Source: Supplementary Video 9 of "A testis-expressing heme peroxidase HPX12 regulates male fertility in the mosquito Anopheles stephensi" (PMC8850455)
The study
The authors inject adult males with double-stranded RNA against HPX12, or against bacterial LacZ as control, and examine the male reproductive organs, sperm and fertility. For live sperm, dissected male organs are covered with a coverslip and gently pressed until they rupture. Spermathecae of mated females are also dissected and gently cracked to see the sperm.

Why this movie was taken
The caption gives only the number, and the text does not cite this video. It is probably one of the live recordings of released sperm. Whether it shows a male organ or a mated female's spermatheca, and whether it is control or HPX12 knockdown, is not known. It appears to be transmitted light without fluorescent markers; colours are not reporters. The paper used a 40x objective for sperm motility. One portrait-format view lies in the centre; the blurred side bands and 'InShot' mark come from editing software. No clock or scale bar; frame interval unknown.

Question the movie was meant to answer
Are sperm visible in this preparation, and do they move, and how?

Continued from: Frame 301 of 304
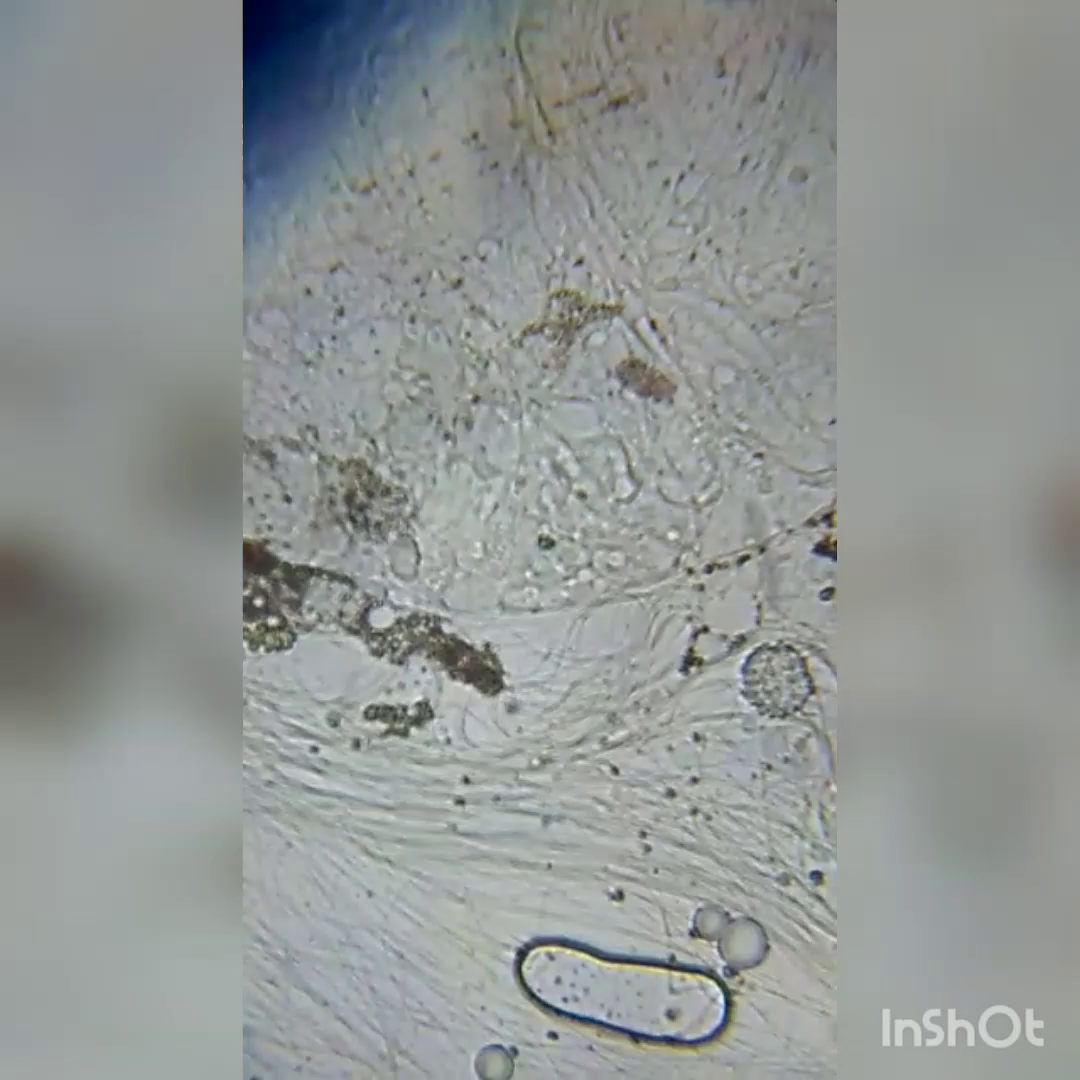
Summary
This preparation of ruptured mosquito reproductive tissue holds a broad bundle of long threads, probably sperm tails, most of them still and a few beating. Such tails beat when dynein, powered by ATP, slides axonemal microtubules. Only the bundle's edge was discernible at frame 7; by frame 12, lower exposure had revealed threads already present. From about frame 14 to the end, threads in one clear pocket, between the longest cell clump and the small clump below it, bent continually. Arcs swept across it, mainly toward the longest clump's tip and down toward the bundle, and loose granules were pushed about. The largest change came at frames 187–215, when the outermost granule of the small clump also swung by about half its width. Everywhere else, threads, clumps, embedded granules and a motorless bubble shifted together, as when slide or camera moves. The packed bundle and the loops beyond the clump's tip kept their form throughout, apart from changes of contrast near frames 158 and 301. Moving alignment shadows hid and uncovered tissue without altering it. A second set of gathered filaments lay beyond the vesicle-rich material, and an intact granular body came fully into view by frame 267.

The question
Yes, with limits. Sperm are probably visible: many long, even-width threads lie bundled or crossing, and some bend by themselves, which muscle or connective fibres would not be expected to do. In Drosophila, sperm and chordotonal neurons are the only cells whose cilia or flagella contain dynein motors (PMC8565470). No head is identifiable. Sperm do move, but only locally: slow bending waves run through the pocket (clearest at frames 107–134, 187–215 and 267–298), and one crest takes roughly 20–30 frames to cross much of it. No tail swims away. The rest show no movement beyond the shared drift. Local fluid movement could contribute, but repeated crests with a preferred direction favour active flagella. The unknown frame interval prevents a beat rate, and unknown organ and treatment prevent any conclusion about HPX12.

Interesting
1. Beating is confined to the one pocket, while neighbouring tails stay still (frames 14–301). Free space may let those flagella bend while others are packed, stuck to the glass or not yet activated; the confinement is clear, the cause is a guess. Gently diluting the same preparation, or adding a known motility activator, would show whether still tails can beat.

2. The waves are slow, broad arcs. Culex sperm can show a small, short wave riding on a large, long one (PMC9934393), and only the long kind would survive this video's compression. High-speed, fixed-focus imaging with an ATP-depleted control would show the true waveform and exclude passive drag by fluid.

3. A rounded body packed with even granules survives intact beside the tails (frames 186–301). It could be a germ-cell cyst, implying testis tissue and perhaps immature tails nearby, or a fat-body cell or cluster. The body is clear; its identity is very uncertain. DNA, Vasa and neutral-lipid staining would discriminate between them and help identify the organ.

